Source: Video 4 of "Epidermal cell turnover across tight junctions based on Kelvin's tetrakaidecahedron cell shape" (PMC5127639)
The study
The authors ask how the tight junction (TJ) barrier of mouse-ear epidermis is maintained while keratinocytes move up through it. Epidermal TJs form a single-layered, honeycomb-like mesh of polygons in the second cell layer of the stratum granulosum (SG2). They combine whole-mount staining with live imaging.

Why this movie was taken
To follow one TJ polygon closely over time in living skin. An anaesthetised transgenic mouse expresses the TJ scaffold protein ZO-1 fused to the fluorescent protein Venus (green) under the involucrin promoter; no other treatment is described. Green lines mark Venus-labelled TJs. The ear was imaged by two-photon microscopy as z-stacks at 0.6 µm intervals, processed in Imaris. There is one en face image panel, with a time bar and a clock in minutes below it, reading 360 min at the end; the interval between time points is not stated. Scale bar 10 µm. The movie opens with a text card, and many frames are repeats.

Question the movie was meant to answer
Do the Venus-labelled edges of a given polygon change over time, and if so where and how?

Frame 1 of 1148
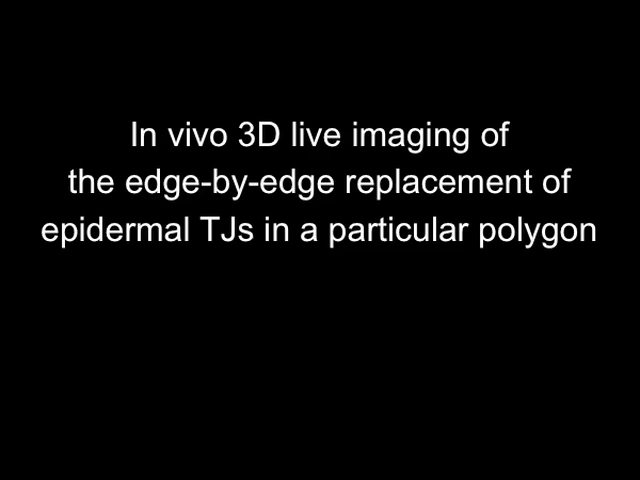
The mouse ear epidermis is a stratified sheet that renews itself constantly: keratinocytes born in the basal layer move upward, flatten in the stratum granulosum, and die into the cornified layer. Its paracellular seal sits in the second granular layer, SG2, where claudin strands join neighbouring cells into a honeycomb of tight junctions, each polygon outlining one cell. ZO-1 is the cytoplasmic scaffold that gathers claudins and links them to actin. Here ZO-1 is fused to Venus and driven by the involucrin promoter, which is active in differentiating suprabasal cells, so the reporter marks junctional scaffold and does not itself measure sealing.

The system faces a conflict: an SG2 cell must eventually leave the barrier layer and the cell below must take its place, yet the seal should never open. A new junction could form beneath before the old one is lost, either around the whole cell at once or one edge at a time. Following a single polygon can separate these options.

The tissue is not yet in view. The opening card names "edge-by-edge replacement", which is the authors' conclusion, so the polygon's starting state is unknown and the claim remains to be checked against its edges.

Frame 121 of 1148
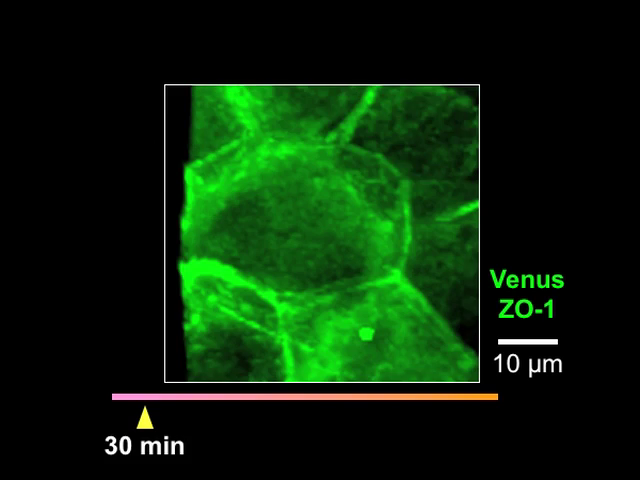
At the start of imaging the SG2 polygon shows two possible signs of a layer handing over its seal, though neither is yet a clear second junction. Along one lower side two ZO-1 lines run about 5 µm apart and converge toward the ends, and the upper flanks have a thin outer line with a broader, diffuse band inside it. Other sides look single.

By 30 min the inner line of the lower pair is much thicker and brighter, and its outer partner brightens too. The adjoining lower edge also sharpens into a continuous line, but the upper flanks change less. The pair could be an old and a new junction of one cell, or this cell's own edge being reinforced beside a junction that belongs to the neighbour; the wide gap slightly favours the second. Unequal change among the sides favours local control, although a shift in focus or brightness could exaggerate it. One en face view cannot show which line lies deeper, and no edge has clearly disappeared, so replacement is not yet demonstrated.

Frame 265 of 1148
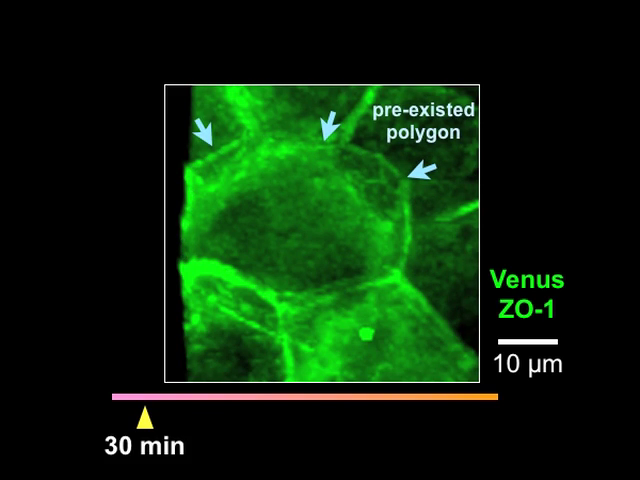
The tissue does not advance here: the clock stays at 30 min and the ZO-1 pattern is unchanged, so this pause only identifies which junction is the older one. The authors trace the pre-existing polygon as a closed loop along the thin outer line of the upper and right-hand sides. The SG2 cell therefore still has a traceable old perimeter, although ZO-1 is faint on the arrowed upper edges, and continuous scaffold alone does not prove a tight seal.

Inside those upper edges lies the broad, diffuse ZO-1 band, set back by several micrometres at the widest point. It could be scaffold gathering for a new junction, or simply a cortical or cytoplasmic pool; condensation into a sharp line would favour the first.

On the lower doubled side the trace follows the thick inner line. That line is therefore probably an existing edge being reinforced, and its outer partner may belong to the neighbour's junctions.

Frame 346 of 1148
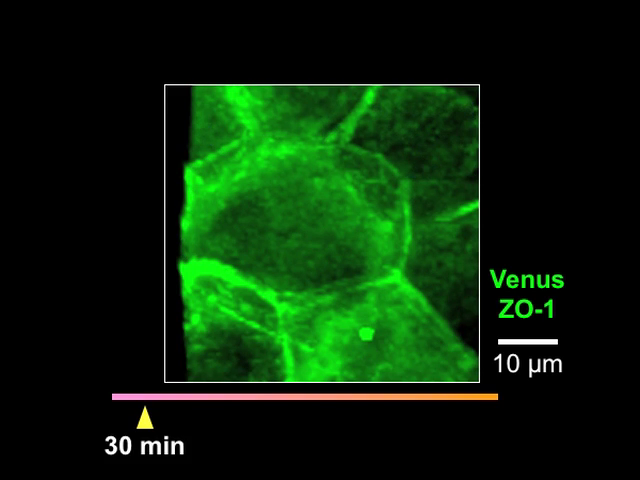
The tissue does not advance: the clock still reads 30 min and every ZO-1 edge keeps its place and brightness, so this interval says nothing about how fast the junctions turn over.

With the labels gone, the upper side of the polygon can be seen whole. The neighbours' junction runs in to meet the old perimeter there, so the SG2 cell still appears to be tied into the surrounding honeycomb at that corner. Along the upper right, the old edge is a thin line of ZO-1, and a few faint strands lie between it and the diffuse inner band. These strands could be scaffold or cortical actin-linked ZO-1 reorganising between the two, or just folds of the cell surface; a still image cannot tell. If edges are replaced one at a time, the inner band should sharpen here before the thin outer line is lost, while other sides stay unchanged.

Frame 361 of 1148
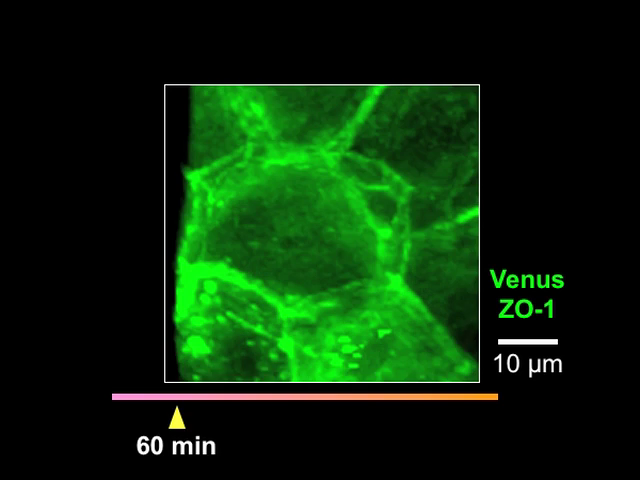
The SG2 cell now appears to be assembling a second junction just inside its old perimeter on some sides. Between 30 and 60 min a fine, angular ZO-1 line emerges at the upper right, about 4 µm inside the thin outer edge, which persists. Only faint strands lay there before. The left side, previously mostly a single line, now has a fainter, patchy inner partner.

This overlap would let the old edge keep sealing until the new one is ready. Probably ZO-1 is recruited to a line where neighbouring cells meet the incoming cell, although depth remains unresolved. The broad band further inward also narrows and ends at a bright node on the right side; it could be a second candidate, or cortical scaffold.

Other sides behave differently: the lower left edge stays thick, and the lower right edge becomes less distinct, so its earlier sharpening did not last. Saturated grains increase over the cells below, but they may be material over the cells rather than scaffold, so I would not read them as internalised junctions. The image is brighter overall, but that alone would not create a new line or weaken one edge.

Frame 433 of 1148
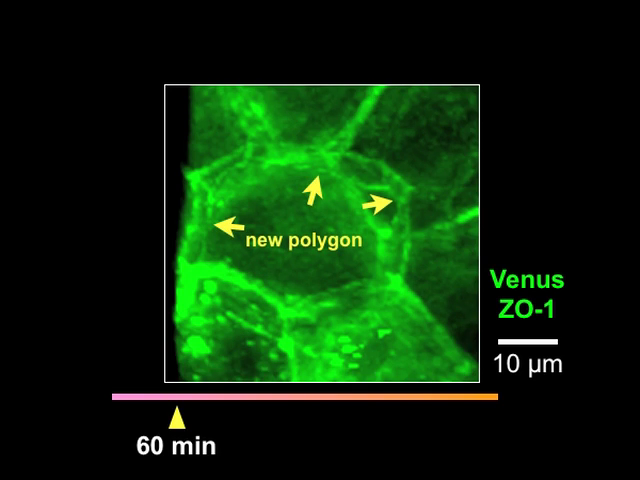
The tissue does not advance: the clock stays at 60 min and every ZO-1 edge holds its place and brightness. What is new is the authors' reading, which marks a new polygon at the left, upper and upper-right sides. All three sites lie within the old perimeter, so the barrier there would be in overlap, with new junction present before old junction is lost.

The upper-right mark points past the broad inward band to the fine ZO-1 line just inside the old edge. This supports the fine line as the new junction, and the band may instead be cortical scaffold, or a cell border at another depth.

A narrow gap between old and new lines would suit a cell just beneath joining the same neighbours, probably through ZO-1 recruitment at three-cell contacts. The lower sides are unmarked, so a complete second ring is not shown, and no old edge has yet been lost.

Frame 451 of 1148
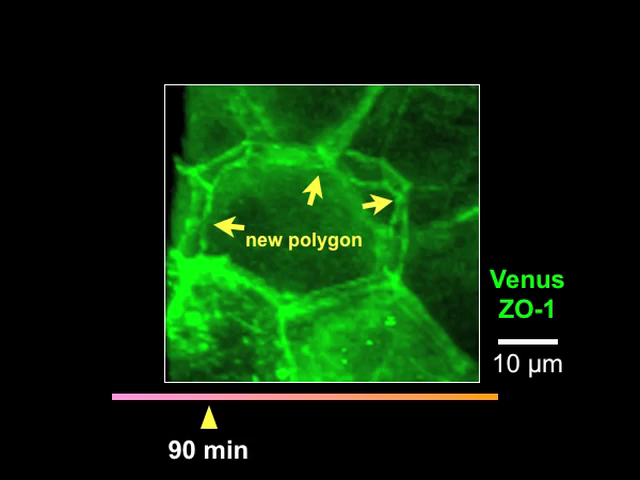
The new junction is consolidating inside the old one, and the two still coexist. Between 60 and 90 min, ZO-1 at the upper left condenses from a patchy inner partner into a fine line with a sharp corner, joined to the old vertex by a short strand. On the upper right, the inner line becomes a clearer angular path beside the still-intact outer edge. Such linking strands are probably junctions running between the two levels along contacts with neighbouring cells. They would be needed to close the gap between the rings, though depth is unresolved.

The bright node and broad band further inward on the right have faded while the fine line stays, supporting the view that they were a transient scaffold pool or cortex.

On the right side a second line now runs from the new corner just inside the old edge. The lower right edge resolves into near-parallel strands, so doubling may be starting there; the lower left stays a single thick edge. The grains over the cells below shrink and thin out, which says little about the junctions. No old edge is lost yet.

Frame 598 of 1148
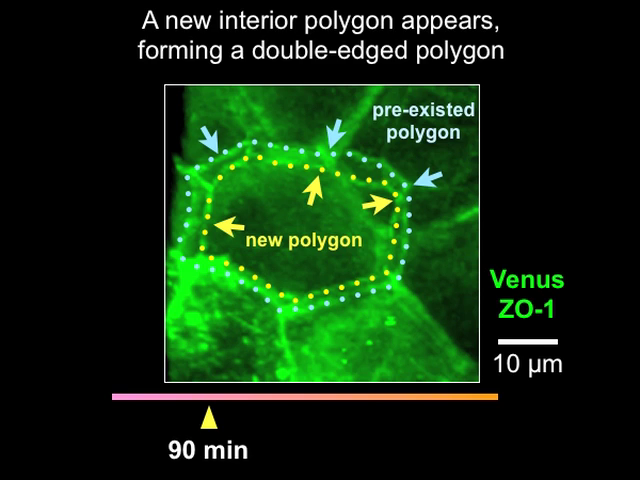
The tissue does not advance: the clock stays at 90 min and the ZO-1 pattern is unchanged, so this interval adds only the authors' reading. They trace two complete nested polygons, meaning the SG2 barrier would be doubled around the whole perimeter, with a full new ring available before any old edge is given up.

ZO-1 supports this best on the left and upper right, where two lines are separable by a few micrometres. Along the upper side, the rings run on either side of a bright band. The lower left still looks like one thick edge, so my "single" reading there may have been two junctions too close to resolve.

Granular cells in mouse ear are known to stack in columns, so a cell directly beneath, meeting the same neighbours, would naturally form a nested ring. The uneven spacing probably reflects how steeply each contact slopes between the two levels. If replacement is edge by edge, individual outer edges should now disappear at different times while the inner ring stays closed.

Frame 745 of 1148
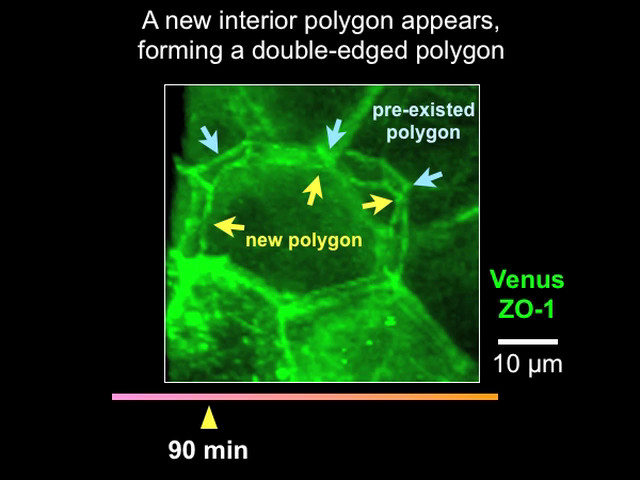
The tissue does not advance: the clock stays at 90 min and every ZO-1 edge holds its place. With the tracing removed, the SG2 cell's double perimeter can be judged directly, and it is less uniform than two complete rings. Old and new edges separate clearly on the left and upper right and run close together down the right side to a shared bright vertex. The lower right shows near-parallel strands, but the lower left remains one thick edge.

The inner line at the upper right is hard to follow back to the upper vertex, where only diffuse ZO-1 bridges the space. That stretch may be immature junction, or may slope through depth and blur in this view. The intact outer edge could still seal there, which is presumably the value of the overlap. Short strands joining the two levels persist, consistent with neighbours contacting both cells. No old edge has been lost.

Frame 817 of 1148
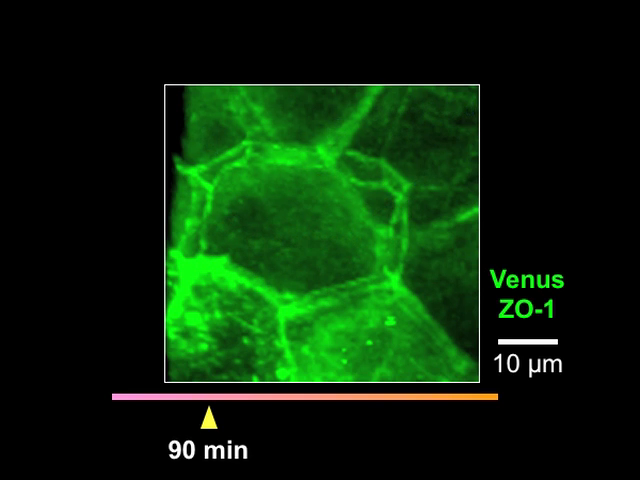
The tissue does not advance: the clock stays at 90 min and every ZO-1 edge holds its place, so the SG2 cell is still in the overlap stage with no old edge lost.

With the labels gone, a faint ZO-1 line can be seen running outward from the old right-hand corner. This is probably a border between two neighbours, making that corner a three-cell contact. A short strand links it to the bright new corner just inside, as expected if the seal between those neighbours extends down to the new level.

The inner upper-right line also appears to run into the diffuse band leading to the upper vertex, so the break I suggested may be only weak scaffold. The old edge is itself faint beside that vertex, but neither weak stretch shows whether the seal leaks.

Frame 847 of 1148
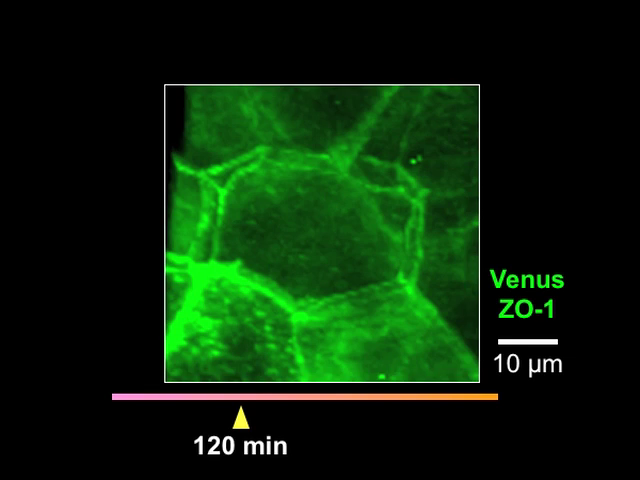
The new junction now forms a more continuous inner line while the old one still persists, so the SG2 barrier remains in overlap. Between 90 and 120 min, the broad ZO-1 band on the upper side fades and leaves two finer lines. The inner upper-left line runs smoothly from its corner into the upper side, and the inner upper-right line can now be followed almost to the upper vertex. This supports my suggestion that the apparent break there was weak scaffold. ZO-1 is probably being concentrated into the junction as the diffuse cortical pool disperses, though a dimmer image or a different focus could also strip away haze.

On the right, the two lines run close together but remain separate. The lower right edge loses brightness and its strands are harder to resolve, so doubling there has not clearly progressed. The thick lower left edge remains strong. The old upper-right edge is still faint beside the vertex but present, so no old edge is clearly lost. The whole field shifts slightly, so the polygon's displacement is not evidence of cell migration.

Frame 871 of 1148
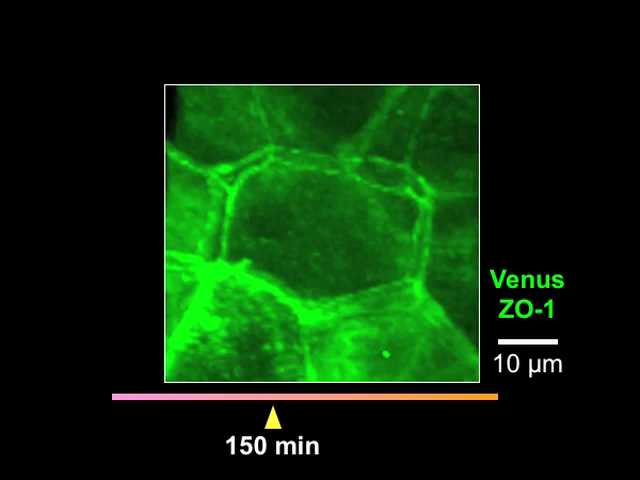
The balance of ZO-1 on the left side of the SG2 cell is shifting from the old junction to the new one, the first sign here that an old edge may be coming apart. Between 120 and 150 min the outer left line, previously bright and beaded, becomes faint and blurred, while the inner line sharpens into a continuous edge. Scaffold is probably leaving the old junction as the new one matures, though a tilt in focus could blur one line, and the old edge is still detectable.

The upper right stays in overlap: the outer edge persists, and the inner line now reaches the upper vertex as the haze there thins. That strengthens the weak-scaffold reading of the earlier gap. Along the upper side both lines are finer and beaded, so neither is clearly winning. Sides at different stages favour local, edge-by-edge control.

The thick lower left edge and its vertices stay strong, with no resolvable handover.

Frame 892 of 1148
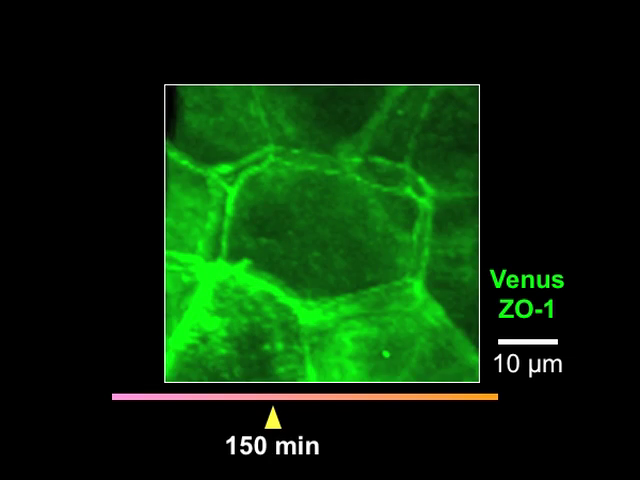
The tissue does not advance: the clock stays at 150 min and every ZO-1 edge keeps its place and brightness. The fading of the old left edge therefore still rests on a single time point, and only continued loss at later times would separate dismantling from a tilt in focus.

On that left side, the new edge is tied in at both ends. A short strand joins its upper corner to the old vertex, and its lower end runs into the intensely labelled lower left vertex, where the faint old edge also ends. If these contacts carry claudin strands, which ZO-1 alone cannot show, the new edge could already take over the seal on this side while the old one is lost. The label at that vertex and along the thick lower left edge is so bright that two closely spaced junctions there could not be told apart, so the lack of a visible handover is weak evidence that none is happening.

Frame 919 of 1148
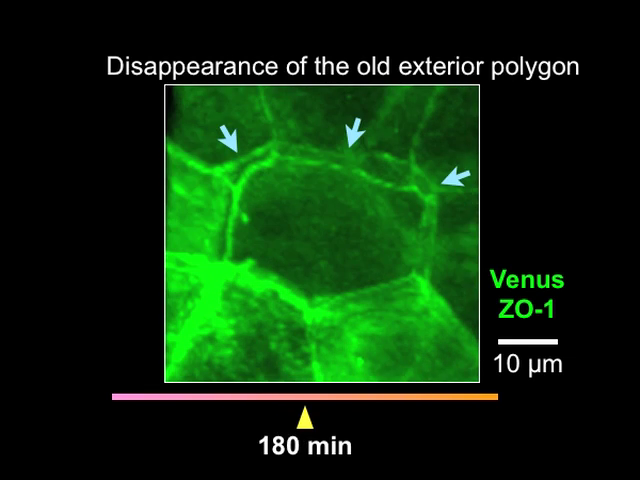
The SG2 cell is now giving up parts of its old junction while the new one holds, the clearest sign so far that the handover has passed from overlap to dismantling. Between 150 and 180 min, the old edge dims most at the right-hand corner, where its height above the surroundings about halves, and it breaks up along the upper side near the old upper vertex. The inner line stays bright and becomes more continuous from its upper-left corner across to the right, and such opposite changes argue against simple dimming. ZO-1 is probably leaving the old contacts as they come apart or are internalised, which the continuous inner junction would make safe.

The broad strand from two neighbours that met the old upper vertex fades in the same step, as if their contact at that level were also being given up.

Loss is uneven: the authors mark three fading sites, but the upper-left old edge is still distinct, a short upper-right stretch survives, and the rest of the upper side keeps a faint outer line. The old left edge is weaker again but not gone. Both lines blur on the right side, where focus could contribute. A grain beside the left inner edge is of uncertain origin. The thick lower left edge persists.

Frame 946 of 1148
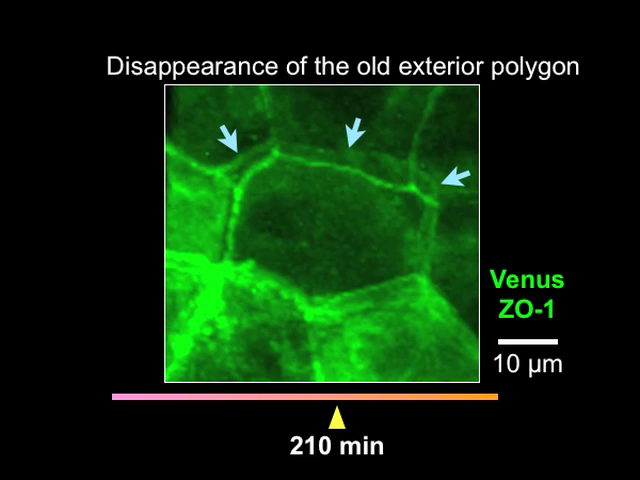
The SG2 cell's old junction is now the weaker partner along all its upper sides, leaving the new one as the main continuous ZO-1 line there. Between 180 and 210 min the upper-left old edge, still distinct before, fades to a hazy band, and the surviving upper-right stretch loses much of its contrast but can still be traced. The inner line over the same span stays sharp and unbroken, which argues against simple dimming. The old junction is probably losing its scaffold to disassembly or internalisation once the new one can carry the seal.

At the upper right, the border between two neighbours now runs straight to a bright node on the new line. The former linking strand has thus become part of that border, which would keep the three-cell contact closed at the new level. The broad strand at the old upper vertex has nearly gone, so the neighbours' visible contact is now the finer one.

Loss remains uneven: the left side still has an outer line about as bright as the inner one, and the right side is still a blurred double band. The thick lower left edge dims and turns granular without a clear replacement line. The grain beside the left inner edge has gone.

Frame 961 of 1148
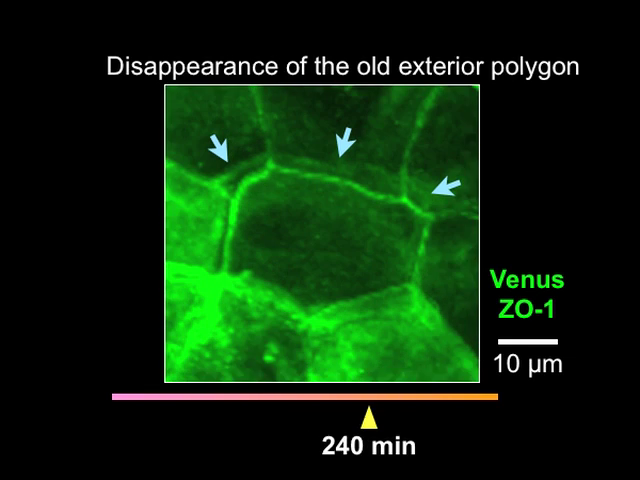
The handover on the right side is now resolving into a single junction. Between 210 and 240 min, the blurred double band there gives way to one beaded ZO-1 line descending from the new right-hand corner. Its course matches the outer member of the pair to within a micrometre, yet it starts from the new corner. Either this stretch of the old edge was kept and joined to the new ring, or the inner line moved outward by 1 to 2 µm while both were blurred; the sampling cannot tell. Its beads and gaps suggest ZO-1 is still gathering there.

Neighbour borders now meet the new ring more cleanly: the one at the upper-right corner strengthens, and a faint border extends outward from the right-hand corner. This would carry the seal between neighbours to the new level.

Old-edge loss continues at the upper right, where only a trace is left, but not everywhere: a faint line persists at the upper left and along the upper side. The left outer line becomes more distinct again, beside an inner edge that has filled into a smooth, continuous line. The left neighbour's own cortex may contribute to it. The lower edges stay broad and diffuse, so replacement there remains unresolved.

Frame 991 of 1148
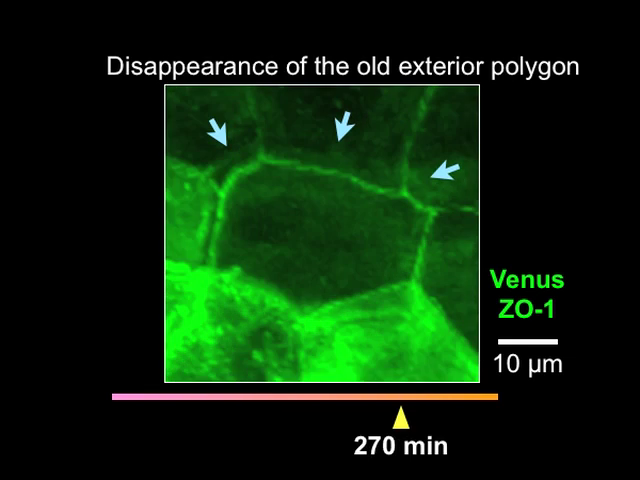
The old junction is now almost gone along the upper sides of the SG2 cell, while the edge on the right is being completed. Between 240 and 270 min, the faint old traces at the upper left and upper side sink close to background, and the beaded right edge fills into a nearly continuous ZO-1 line between its two corners. This fits my suggestion that scaffold was still gathering there, probably as ZO-1 clusters merged. The border running outward from the right-hand corner also sharpens, so that three-cell contact is now well defined.

The new upper and left edges dim but stay unbroken, so some of the old line's fading may be general dimming. The left side does not follow the upper one: its patchy outer line is as distinct as the inner edge, so its old junction either persists longest or is overlaid by the bright neighbour's cortex.

The polygon widens by roughly 2 µm, but both left lines shift together, so tissue distortion is as likely as cell spreading. Two strands separate more clearly along the lower right and converge at its right vertex, reviving the possibility of doubling there. The neighbour below that edge holds more diffuse Venus than before.

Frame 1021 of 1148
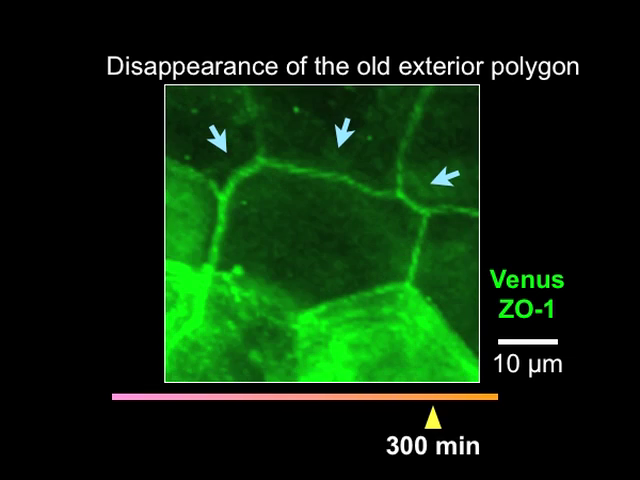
The SG2 cell has now lost the outer line on the left, the slowest of the clearly doubled sides. Between 270 and 300 min the patchy outer ZO-1 line disappears while the inner one keeps its place and strengthens. The old edge was probably dismantled rather than merged into the new one, though 30 min sampling cannot exclude a quick merger, and the bright neighbour's retreating label could account for part of the change. With the upper sides cleared earlier, this supports edge-by-edge loss.

The neighbours' border on the left now meets the new edge in a clean Y, and the border leaving the right-hand corner becomes a strong continuous line. ZO-1 is probably accumulating there as the neighbours' seal is completed at the new level.

Along the lower right, the edge facing the cell sharpens while the second strand breaks into faint streaks, perhaps cortical scaffold, weakening my doubling suggestion. The lower left edge fades to haze. A short kinked strand with a knob-like spur now shows beside its left vertex, perhaps the first resolved piece of a junction there, but it does not span the side, so closure is unproven. The earlier widening partly reverses, favouring tissue distortion over cell spreading.

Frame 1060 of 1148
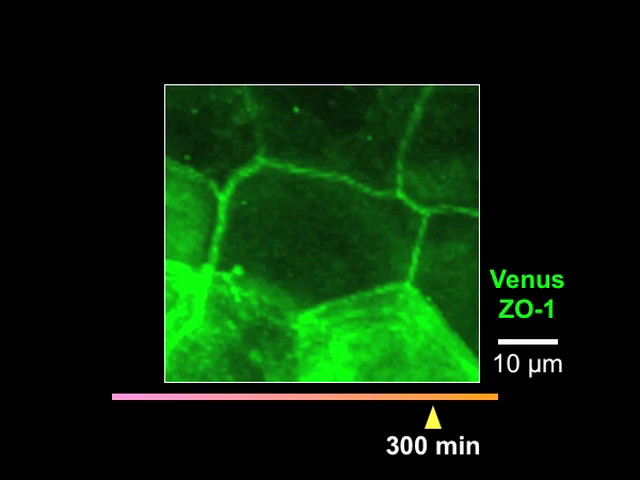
The tissue does not advance: the clock stays at 300 min and every ZO-1 edge keeps its place and brightness. With the labels gone, the three sites where the authors mark loss of the old junction show only low, diffuse ZO-1 and no line, so the upper and left sides now rest on a single, continuous new edge.

The neighbours are not equally tied in to it. Strong borders meet the new ring at the two right-hand corners, but the border leaving the upper-left corner is faint and ends in a hazy patch. That contact may be maturing later, or may slope out of the sharpest focal depth; either way, ZO-1 intensity does not tell whether it seals.

The cells below hold much more diffuse Venus, probably from stronger reporter expression or a larger cytoplasmic pool. This could mask a thin junction along the lower left, so the missing line there is weak evidence of an open ring.

